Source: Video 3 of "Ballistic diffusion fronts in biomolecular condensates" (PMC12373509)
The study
The authors make micrometre-sized droplets (condensates) from long synthetic single-stranded DNA, with no cells involved. They add a short DNA strand, the "invader", that is complementary to a repeated barcode in the droplet core, and study how it moves into the droplets.

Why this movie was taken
It compares invader uptake at different magnesium concentrations. There are four panels, each with one condensate: 25 mM MgCl2 (top left), 20 mM (top right), 17.5 mM (bottom left) and 15 mM (bottom right). The condensates have a core polymer carrying the barcode and a thin shell of a second DNA polymer. Green is the Atto488-labelled invader (1 µM); the core's own dye is not evidently shown. Images are confocal sections, with the focal plane readjusted during recording. At 25 and 20 mM, condensates were added to premixed invader; below 20 mM, invader was added to the well afterwards. Each panel has its own clock (apparently h:min:s), starting at 0 and ending at 50, 20, 6 and 8 min respectively. Scale bars 10 µm.

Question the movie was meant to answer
How is the green invader distributed in the condensate over time, and does this differ with magnesium concentration?

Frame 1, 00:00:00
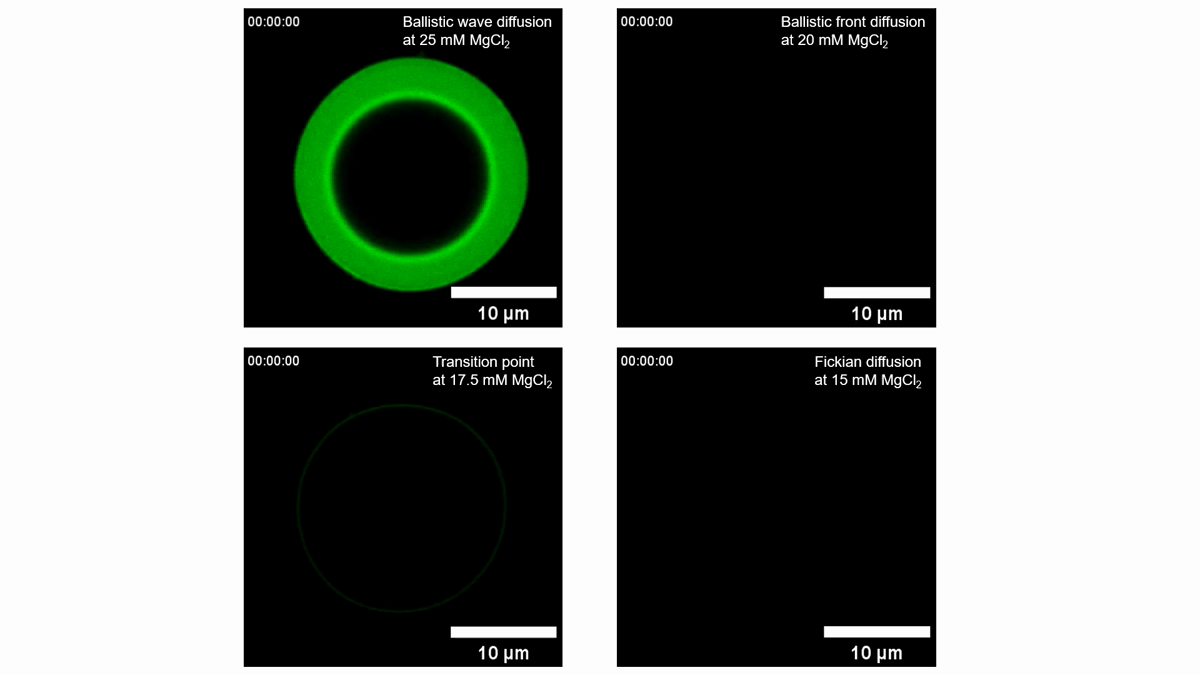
These DNA droplets hold long single strands together through Mg²⁺, which screens the phosphate backbones and, probably, promotes weak, reversible contacts between chains. The core polymer repeats a barcode that the Atto488-invader can base-pair with, and a second polymer forms a thin shell. An entering invader must therefore both diffuse through the network and hybridize to it. In closely related core-shell DNA droplets, the core is more dynamic at 15 mM Mg²⁺ and becomes arrested at higher Mg²⁺ [PMC12423304], so lowering Mg²⁺ here should loosen the network. The experiment asks whether that changes how invader spreads inward.

At 25 mM, invader has already occupied an outer zone about 3.5 µm deep in a droplet about 22 µm across, while the centre holds no detectable invader. The profile is not a simple inward decay: invader is most concentrated at the inner edge, next to the unreached core. This suggests capture by fresh barcodes at an advancing boundary, though one frame cannot show motion. Because this droplet met premixed invader, its clock zero is clearly not first contact.

At 17.5 mM, only a faint rim carries invader, consistent with uptake just beginning at the surface. The 20 and 15 mM droplets are undetectable because the core is not displayed and no invader signal marks them yet, which does not mean they are absent.

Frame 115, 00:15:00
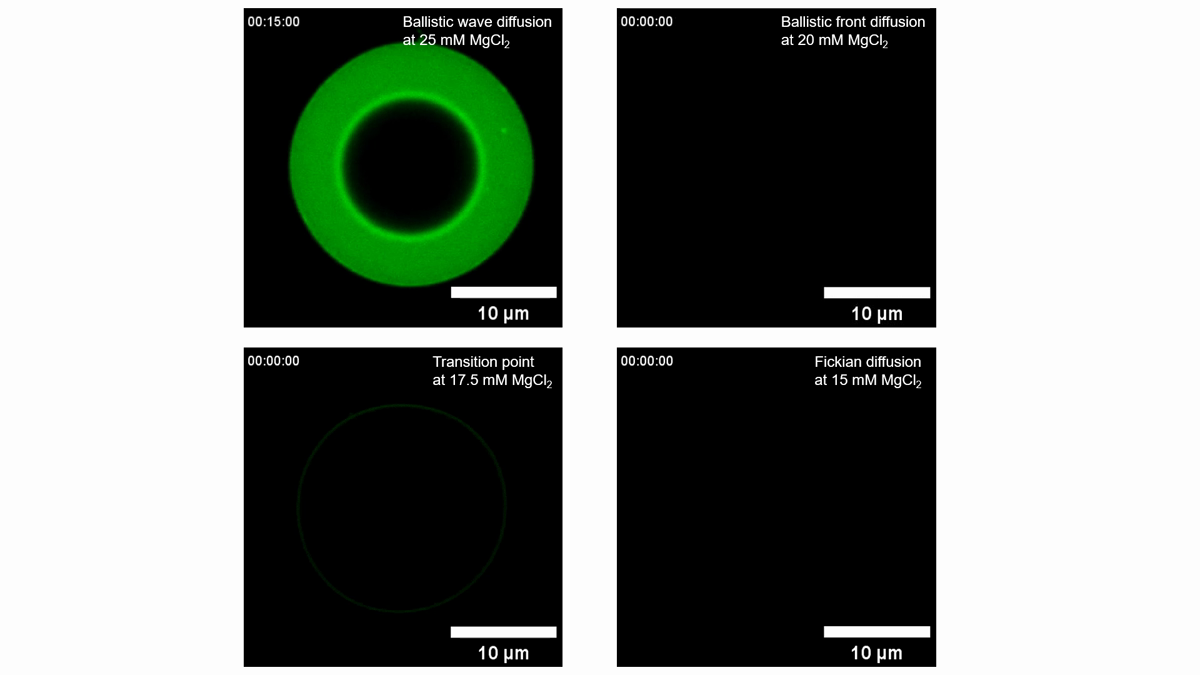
At 25 mM Mg²⁺, the invader front moves deeper while keeping its shape, which supports capture at an advancing boundary. The empty core shrinks from about 15 to 12.5 µm across, and the invaded zone thickens from about 3.5 to 5.3 µm. The invader peak travels with the boundary and the zone behind stays nearly uniform. Probably, incoming strands pass through regions whose barcodes are largely occupied and hybridize at the first free ones.

The front advances only about 1.1 µm in 15 min, far slower than a short DNA strand diffuses in free solution, so binding, a dense network or both limit entry. It slows from about 0.1 µm/min to 0.06 after the first 5 min, although refocusing makes these speeds uncertain.

The droplet also widens by 4–5%. Refocusing could contribute, but alone would hardly enlarge the outline while shrinking the core. In a companion recording of the same study, a label built into the core polymer falls steeply where invader enters, so hybridization probably swells the invaded network and dilutes invader behind the peak.

The other three clocks remain at zero, so Mg²⁺ conditions cannot yet be compared.

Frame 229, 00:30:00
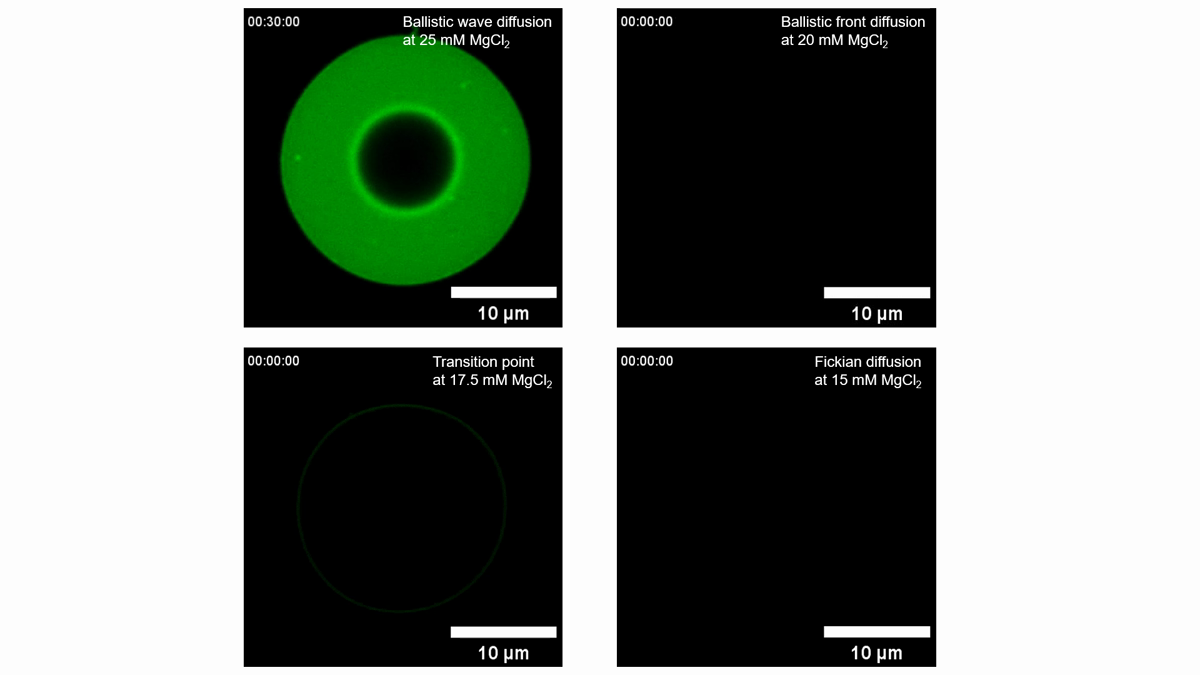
At 25 mM Mg²⁺, the invader front not only keeps advancing but speeds up, although each new strand must now cross a thicker invaded layer. The empty core shrinks from about 12.5 to 9 µm across, so the front moves about 1.9 µm in 15 min, at roughly 0.09 µm/min at first and 0.14 later. Refocusing makes the individual speeds uncertain.

This change of pace does not by itself support or refute the front's "ballistic" label. In a sphere, the advancing front has a shrinking surface of fresh barcodes to fill, which can offset the longer supply path even for ordinary diffusion-limited binding. The invader peak at the front is more telling, since simple inward diffusion would not produce it. In the companion recording with a labelled core polymer, the invader peak lies on the slope where polymer signal is falling. Probably, barcodes at the front have already bound invader while the network is still dense, and swelling then dilutes both, leaving the even, lower signal behind.

The droplet widens only about 2%, too little to separate swelling from refocusing here. The other clocks remain at zero.

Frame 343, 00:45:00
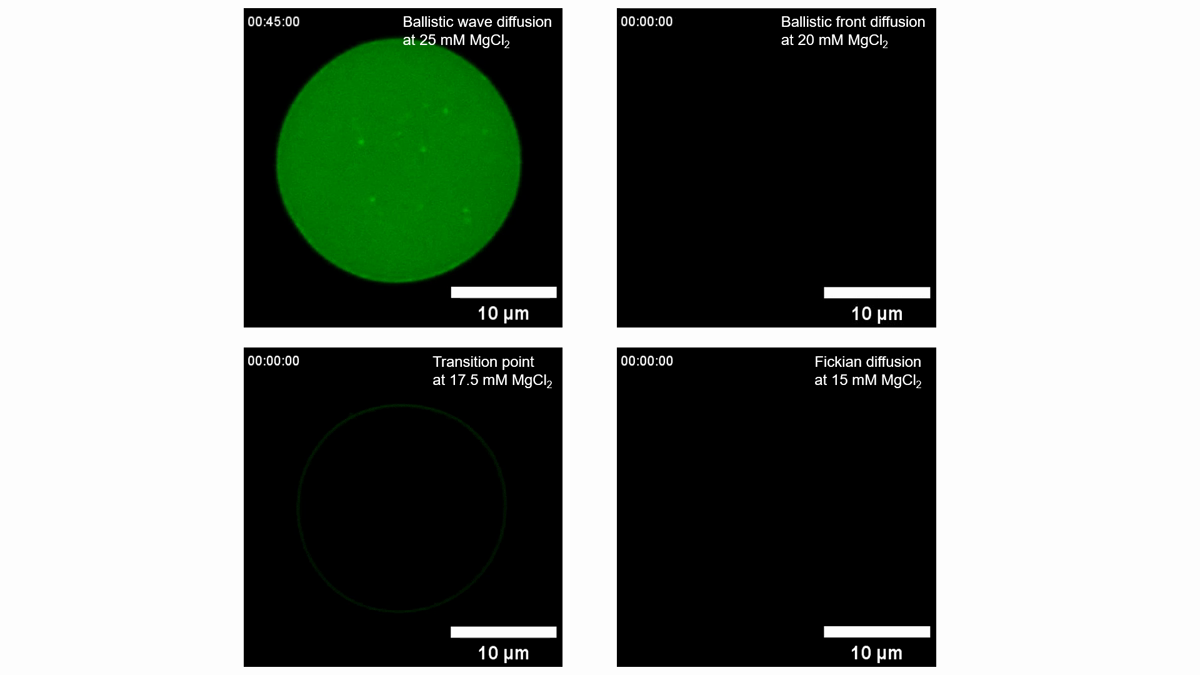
At 25 mM Mg²⁺, invader reaches the centre and the droplet fills almost evenly. The empty core shrinks from about 9 µm across to 3 µm at 40 min and is gone by 42:40, so the front keeps accelerating, from roughly 0.14 to about 0.4 µm per minute.

This late rush need not mean faster transport. A shrinking core offers ever fewer fresh barcodes, and a section slightly off the core's equator would lose a small core early. In a companion recording of a shell-labelled droplet, the front moves inward at a nearly constant speed for most of its path and quickens only near the centre. A membraneless droplet in the same study also forms an advancing front, so a shell is not needed to produce one.

The invader peak converges into a brief excess at the centre at about 41 to 42 min and is gone within about a minute. The excess therefore belongs to the moving front and relaxes quickly, probably as newly hybridized network swells. After closure the whole droplet dims and its outline narrows by about 1%, so dilution by swelling does not explain this dimming; bleaching or refocusing may. Some invader-rich puncta remain, of uncertain origin.

The other clocks are still at zero.

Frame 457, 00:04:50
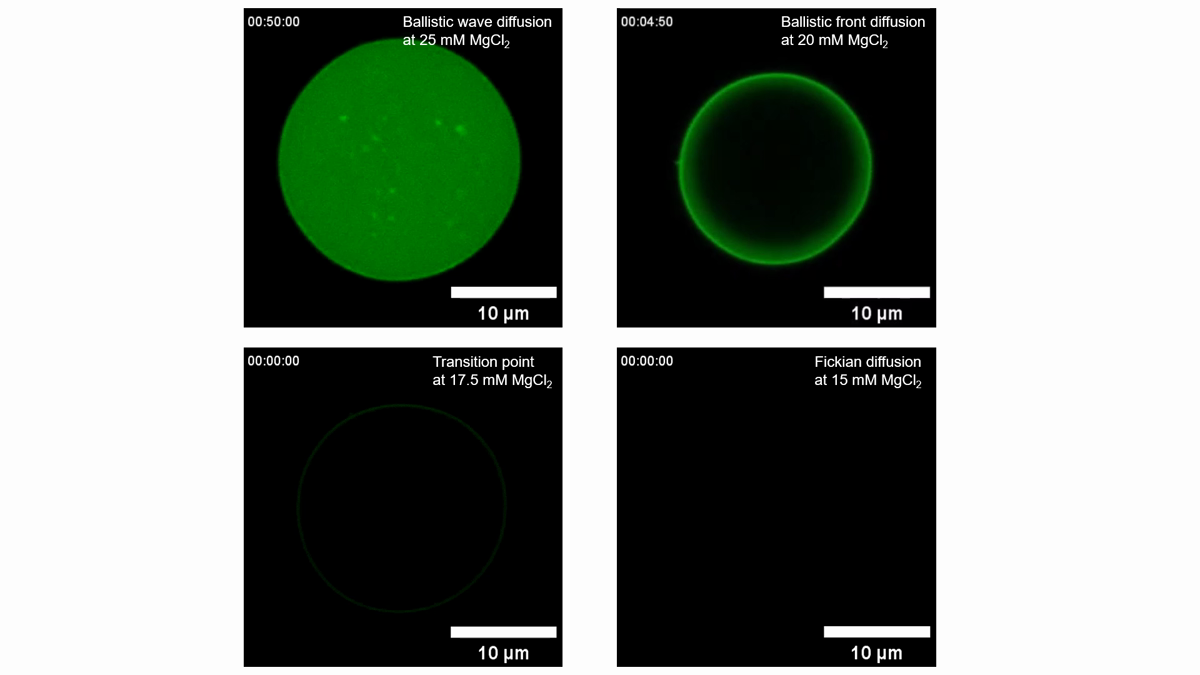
At 20 mM Mg²⁺, the droplet starts taking up invader from its surface, with a different profile from the 25 mM droplet. A rim is barely detectable at 2:20 and still thin at 3:30, but by 4:50 invader is most concentrated at the surface and fades inward over roughly 3 µm. The centre is still almost empty, and no invader peak sits at the inner boundary. In a looser network, some strands probably travel past free barcodes before hybridizing, blurring the boundary. The panel's "front" label is not yet borne out by a sharp edge.

Uptake accelerates, whereas diffusion from a constant supply should start fast and slow down. Invader may reach the droplet late despite premixing, or early hybridization may open the surface network; refocusing may also contribute. The outline widens about 5%, which could reflect swelling.

At 25 mM, invader stays even to 50:00, consistent with near-saturated barcodes. The 17.5 and 15 mM clocks remain at zero.

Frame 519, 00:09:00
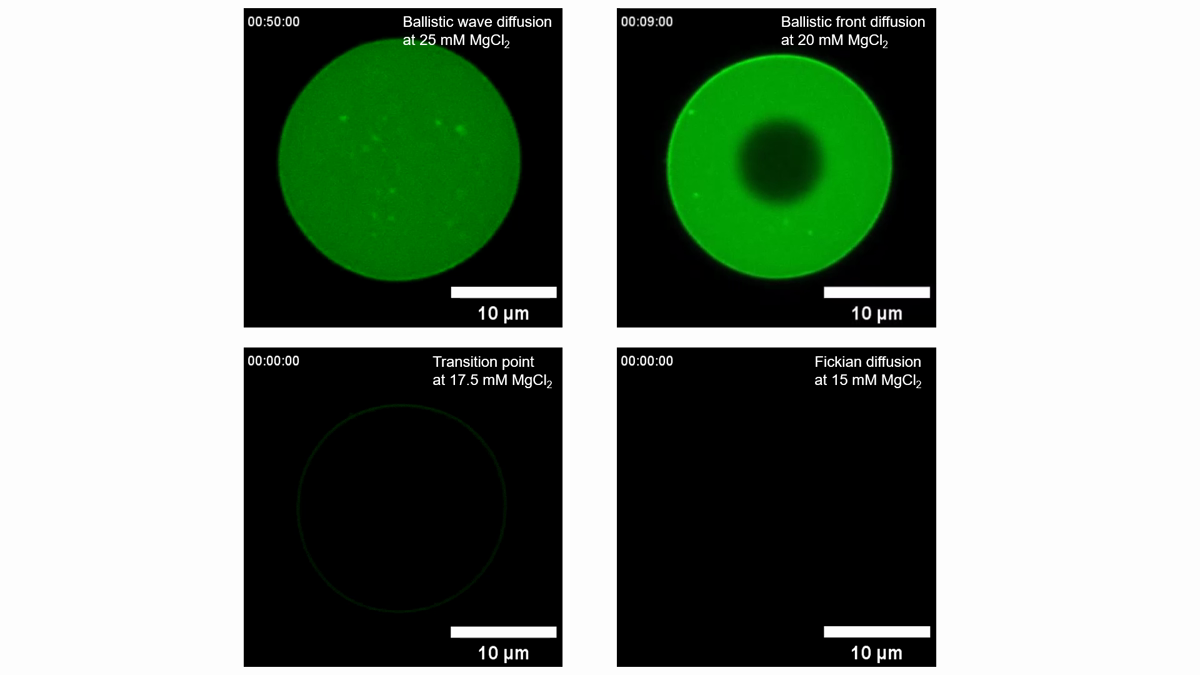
At 20 mM Mg²⁺, invader now advances as a distinct front, so the "front" label that I found unsupported earlier is borne out. The surface gradient becomes a nearly flat plateau by about 6 to 7 min, brightens, then levels off, probably because barcodes near the surface approach saturation and later strands hybridize farther in.

From 6:10 to 9:00 the empty core shrinks from about 14 to 8 µm across. Its boundary moves about 1 µm/min, several times faster than most of the 25 mM advance, and without that droplet's invader peak. The looser network probably relaxes as fast as it hybridizes, so no excess builds up. The steady pace alone does not exclude diffusion-limited binding in a sphere.

The droplet widens about 16% as invader enters, strengthening the case for swelling, though refocusing may add to it. A thin invader-rich rim persists, perhaps at the shell. Faint core signal could be early strands or out-of-focus light.

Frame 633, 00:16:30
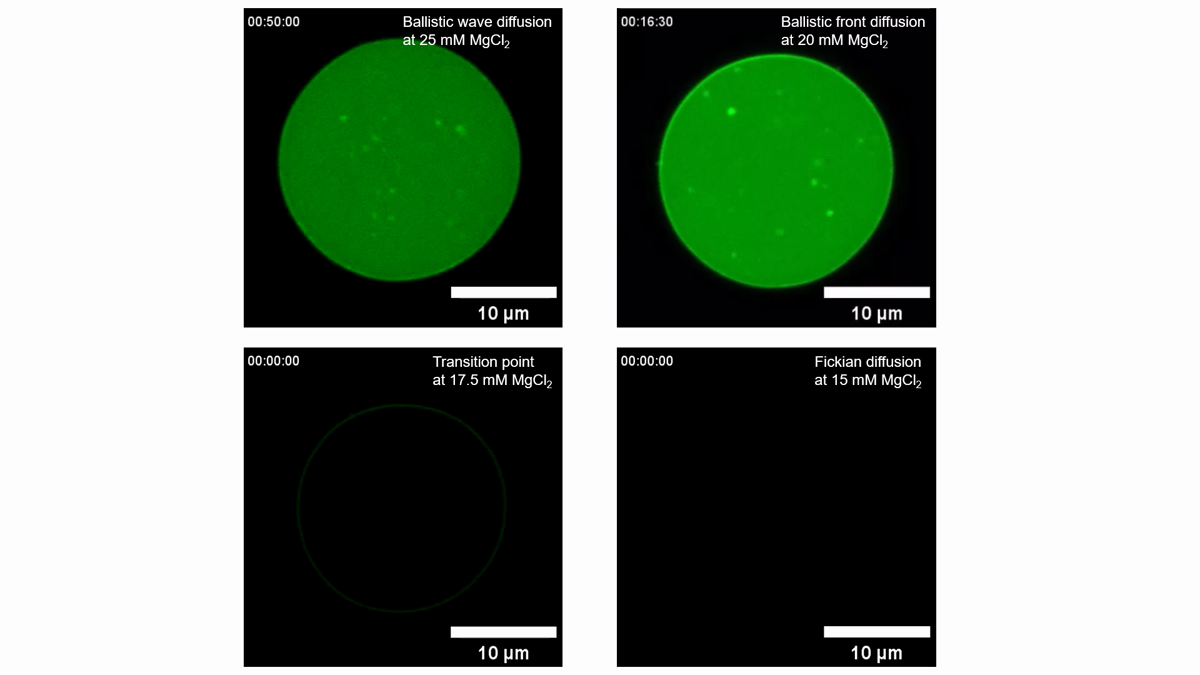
At 20 mM Mg²⁺, the invader front closes on the centre and the droplet fills evenly, so barcodes throughout the core are probably near saturation. The empty core shrinks from about 8 to 5 µm across by 10:10 and is gone by 11:30, versus about 42 min on the 25 mM droplet's clock, though the two starting points differ. The invaded zone becomes only a few percent richer toward the front, never the pronounced peak seen at 25 mM.

The boundary speeds up slightly near the end, to about 1.4 µm/min, while the core volume filled per minute falls to roughly half. Both a front moving at constant speed and supply by diffusion across a thickening layer predict such a fall in a shrinking sphere, so these numbers cannot tell ballistic from diffusion-limited entry.

After closure the interior loses about 15% of its displayed brightness by 16:30, while the droplet widens only about 1.5%, to about 22.5 µm. Swelling that small would dilute bound invader by about 5%, so bleaching, refocusing or some loss of invader probably adds to the dimming. Invader-rich puncta change position, drifting in a fluid interior or crossing the focal plane. The rim persists.

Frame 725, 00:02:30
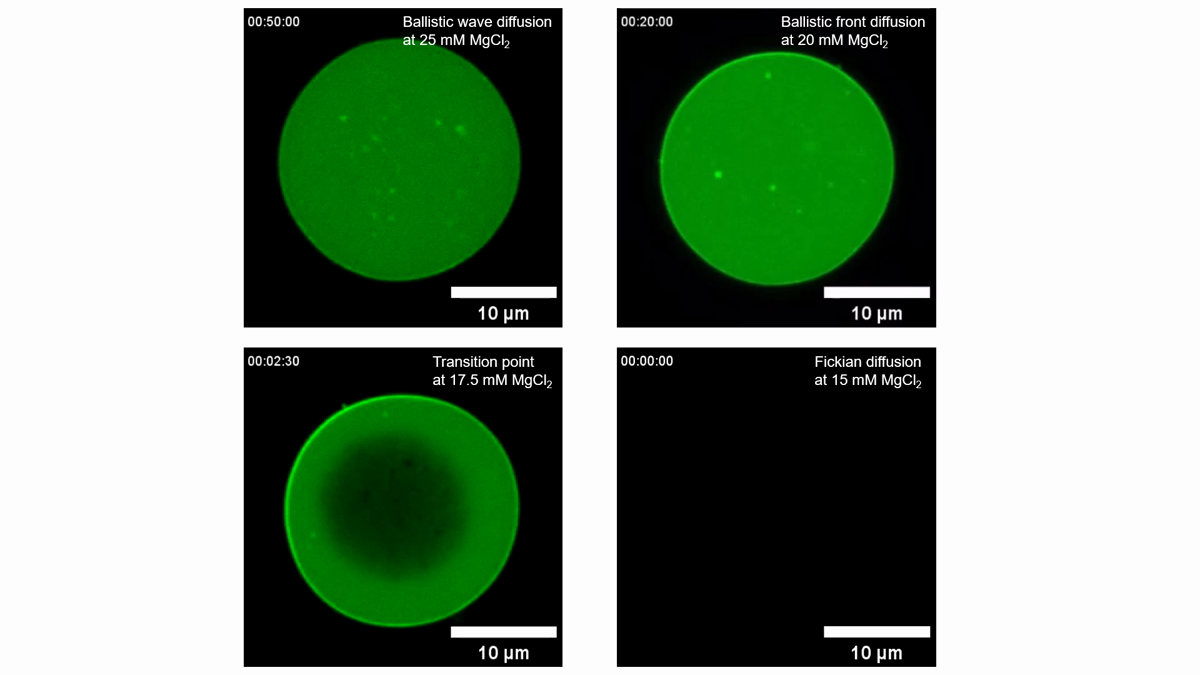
At 17.5 mM Mg²⁺, the droplet takes up invader in the same order as at 20 mM, a surface gradient and then a filled outer zone, but sooner. Invader lines the surface at 0:20, fades inward over several micrometres at 1:20, and by 2:30 forms a nearly flat plateau about 4 µm deep, with signal half-way down to the core level at a diameter of about 12.5 µm. The 20 mM droplet reached that stage at about 7:00, more than 4 min after its rim appeared, although invader was delivered differently.

The plateau suggests outer barcodes are nearing saturation, so capture still shapes the profile. Its inner boundary is about twice as broad as at 20 mM and the core carries weak signal, probably because some strands outrun hybridization in this looser network. Out-of-focus light may contribute.

The droplet widens about 12%, again consistent with hybridization-driven swelling. Filling is clearly uneven: the invaded zone is about 4 µm deep where the rim is brightest but 5.5 µm on the opposite side, so entry probably varies around the shell. The 20 mM droplet shows a weaker offset in the same sense.

At 20 mM, invader stays even to 20:00, supporting near-saturation. The 15 mM clock remains at zero.

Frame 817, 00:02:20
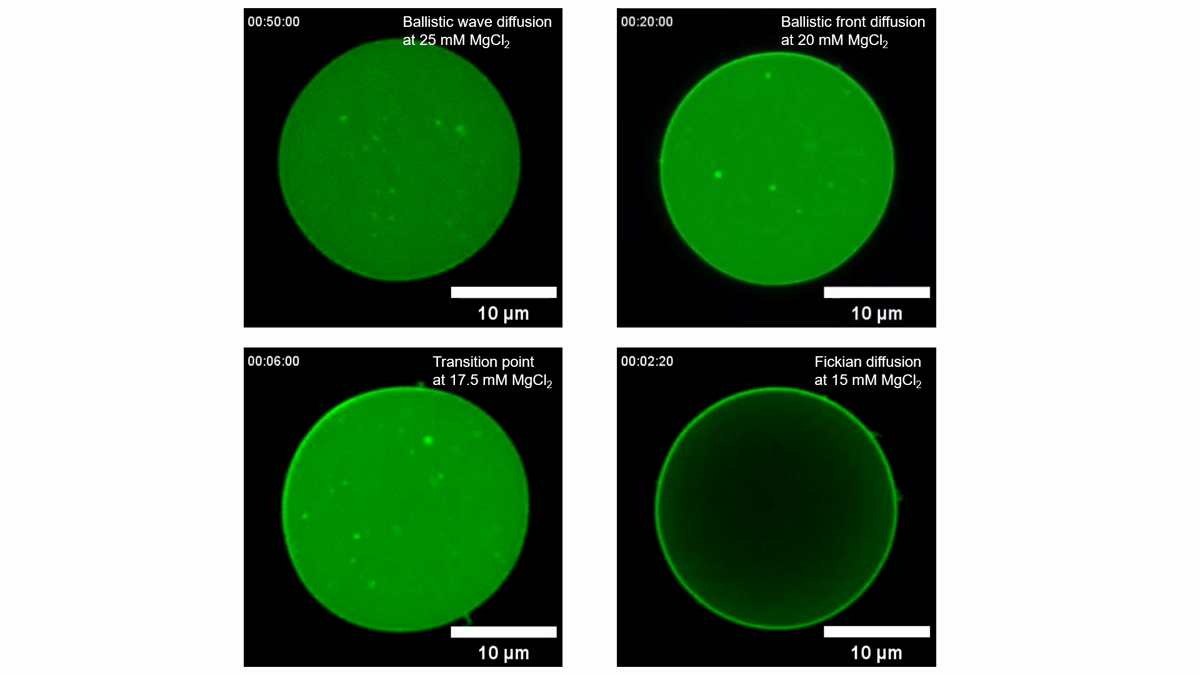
At 17.5 mM Mg²⁺, the invader front closes on the centre and the droplet fills evenly. The weakly labelled core shrinks from about 12.5 µm across to 8 at 3:30 and 3.5 at 4:30, and is gone by 5:30. Its boundary moves about 2 µm/min, roughly twice the 20 mM pace, without an invader peak, and narrows as it closes. Core volume filled per minute more than halves, which any front closing on a sphere at near-constant speed would show, so it does not reveal whether diffusion limits supply. The remnant closes about 1 µm off-centre, toward the brightest rim, where the filled zone was thinner, supporting uneven entry from the start. The droplet widens another 5% or so.

At 15 mM, invader lines only the surface at 1:10; by 2:20 the rim is bright and weak signal fades smoothly across much of the radius, with no plateau or boundary, while the droplet has already widened about 6%. Strands probably penetrate this looser network faster than barcodes capture them. The 20 mM droplet also began with a gradient, but only about 3 µm deep, so the label "Fickian" is plausible but untested. Out-of-focus light may contribute.

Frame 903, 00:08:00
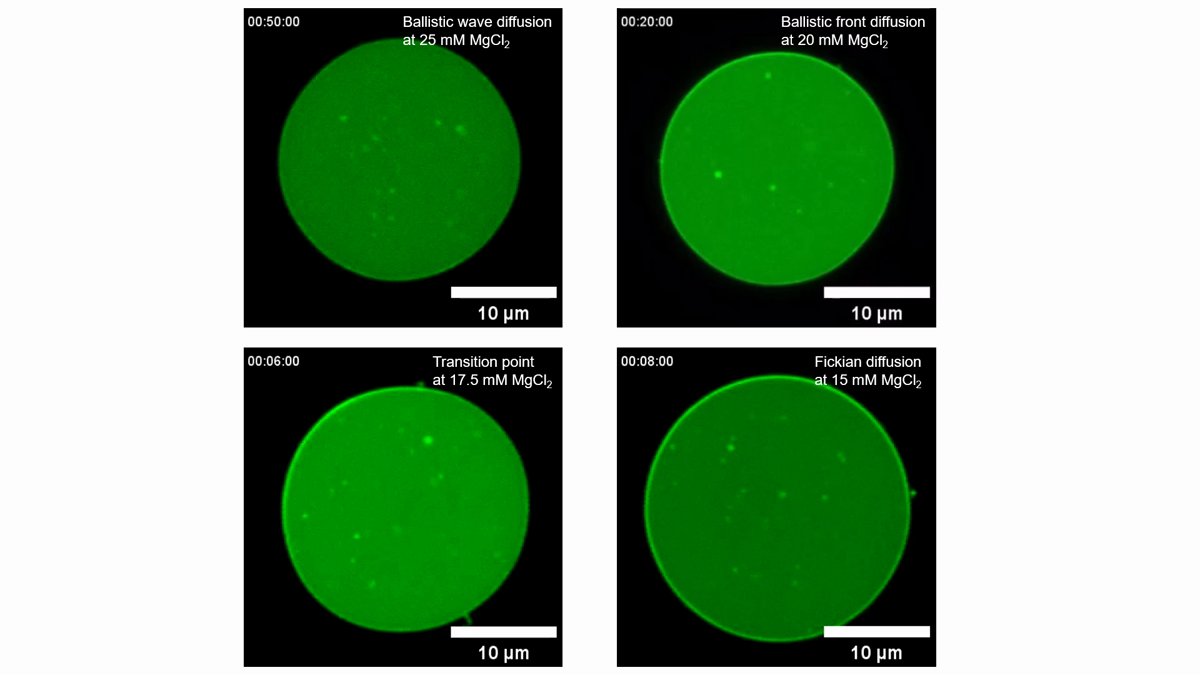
At 15 mM Mg²⁺, invader spreads through the whole droplet within about two minutes, with no sharp front or peak. At 3:10 the outer few micrometres are fairly even, but invader then declines gradually over several micrometres toward a centre that already carries more than half the outer signal; by 4:10 the interior is uniform. Strands probably penetrate faster than free barcodes capture them, so all depths fill together. The outer zone that evens out first suggests capture still matters: "Fickian" fits, but not as free diffusion alone.

The droplet widens about 8% by 4:10, then little more, so swelling probably accompanies hybridization and stops near saturation. The rim stays brighter than the interior, and puncta keep changing position, consistent with a fluid core.

Across the four droplets, less Mg²⁺ turns a slow, peaked wave into a faster front, then a broad gradient. With one droplet each, and invader delivered differently, the profiles are firmer evidence than the times.

